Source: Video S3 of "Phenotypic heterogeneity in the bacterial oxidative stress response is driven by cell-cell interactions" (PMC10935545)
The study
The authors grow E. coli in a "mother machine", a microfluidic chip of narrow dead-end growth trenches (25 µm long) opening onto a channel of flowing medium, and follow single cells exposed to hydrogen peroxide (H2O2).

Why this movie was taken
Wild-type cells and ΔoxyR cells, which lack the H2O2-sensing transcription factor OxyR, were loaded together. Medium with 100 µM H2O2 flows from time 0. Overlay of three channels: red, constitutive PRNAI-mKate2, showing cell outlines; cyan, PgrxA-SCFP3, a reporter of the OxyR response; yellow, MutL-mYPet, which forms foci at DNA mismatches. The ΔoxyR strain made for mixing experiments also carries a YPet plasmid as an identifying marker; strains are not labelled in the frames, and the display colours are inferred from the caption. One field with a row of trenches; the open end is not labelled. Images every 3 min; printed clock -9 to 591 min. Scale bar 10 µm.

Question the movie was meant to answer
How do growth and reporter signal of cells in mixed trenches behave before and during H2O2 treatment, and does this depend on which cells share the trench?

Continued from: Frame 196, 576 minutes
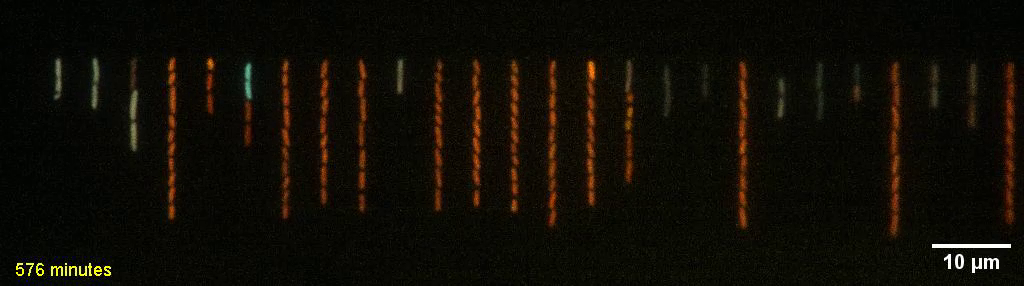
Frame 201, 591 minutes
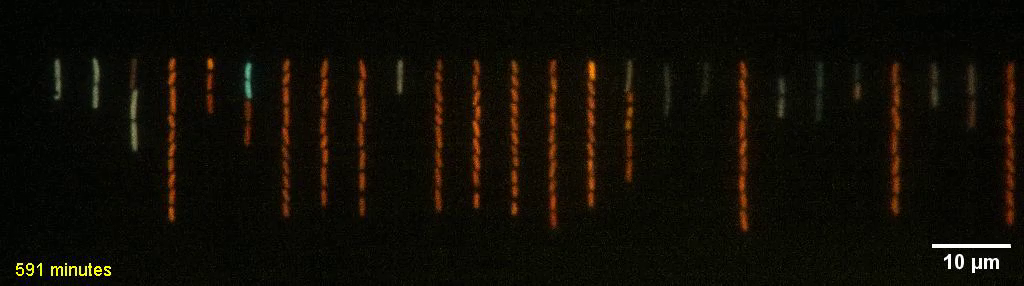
The wild-type files end the movie almost at a standstill: most intact files gain no more than about 1–2% in 15 minutes. One long file's outermost cell, already leaning out of the trench mouth, leaves between 585 and 588 minutes without visible refilling. That single loss fits slow displacement or residual flow and does not signal renewed growth.

PgrxA-SCFP3 stays low in these files, while the SCFP3-brightest cell keeps its length and most of its remaining signal, as expected with little dilution. The short files and probable ΔoxyR cells still do not elongate.

Across the movie, recovery under peroxide depended on OxyR and on neighbours: sheltered wild-type cells recovered first, and many smaller groups followed after induction. Probable ΔoxyR cells did not regrow. The late standstill probably reflects failing supply, so it says little about adaptation.

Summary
E. coli in each trench share the job of removing incoming H2O2. Growth drops at once, and point-like YPet spots are briefly more frequent from 6 to 18 minutes, before defences are up. Wild-type cells switch on PgrxA-SCFP3 from about 15 minutes; probable ΔoxyR cells, identified by YPet and lack of response, show no comparable rise. By 39–66 minutes, deep wild-type cells in long files regain nearly their pre-treatment growth while SCFP3-bright outer cells barely elongate, so outer scavenging probably shelters those behind. From 84 to 282 minutes, recovery spreads to smaller groups and to cells at the mouth, and SCFP3 fades as growth dilutes it. Other short files, the SCFP3-brightest cell and the remaining probable ΔoxyR cells stay stalled. Recovered files then double in about 50 minutes at low SCFP3 until about 350 minutes. They slow from about 370, reach half speed by about 420 as SCFP3 at the mouths disappears, and nearly stop by 470, with short cells and rising mKate2. Failing medium supply is a likely cause: in another recording of mixed trenches from this study, growth and mouth SCFP3 persist to 591 minutes. I would not read this last phase as adaptation to peroxide.

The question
The movie answers this partly. Before treatment (-9 to 0 minutes) ordinary files grow, doubling in about 45–55 minutes, without SCFP3. At 51 minutes, long wild-type files grow with dim deep cells, while short files are mostly stalled. Neighbours therefore matter, through both number and position. Strain matters too: at 147 minutes wild-type cells are growing behind stalled probable ΔoxyR cells, which never regrow here. Most of those cells lie on the mouth side of their file; in the other recording, non-responding cells at the closed end, behind wild-type cells, do elongate. Yet wild-type cells behind probable ΔoxyR neighbours have different fates: one small group recovers by 147–177 minutes, while the SCFP3-brightest cell is still arrested at 591. Strains are inferred, mixed trenches are few, and file length varies alongside composition, so poor shielding by ΔoxyR cells is suggested but not proven.

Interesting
First, elongation resumed before division in one late-recovering lineage: its innermost cell reached about 12 µm at 174 minutes before dividing, and an outer descendant about 12 µm at 228. This could reflect SOS inhibition by SulA. I am confident of the delay in this lineage but unsure of its cause; an SOS reporter and a ΔsulA strain would test it.

Second, some wild-type cells stay arrested for more than nine hours despite strong SCFP3, while an equally short two-cell file regrows. Damage before induction, or chance differences in basal scavenging, could decide this. The early YPet spots fit the reported burst of mismatches before OxyR-driven protection (PMC9827559), so the damage is plausible. The split is clear, but viability is unknown. Peroxide washout with a membrane-integrity dye, and pre-treatment KatG or AhpCF levels, would help.

Third, after recovery, successive outer cells reach the mouth without a new SCFP3 wave. Inherited scavengers may protect them, or group scavenging may suffice. I am moderately sure until about 350 minutes. Removing neighbours optically, or pausing and restoring peroxide while measuring internal H2O2, would separate these.

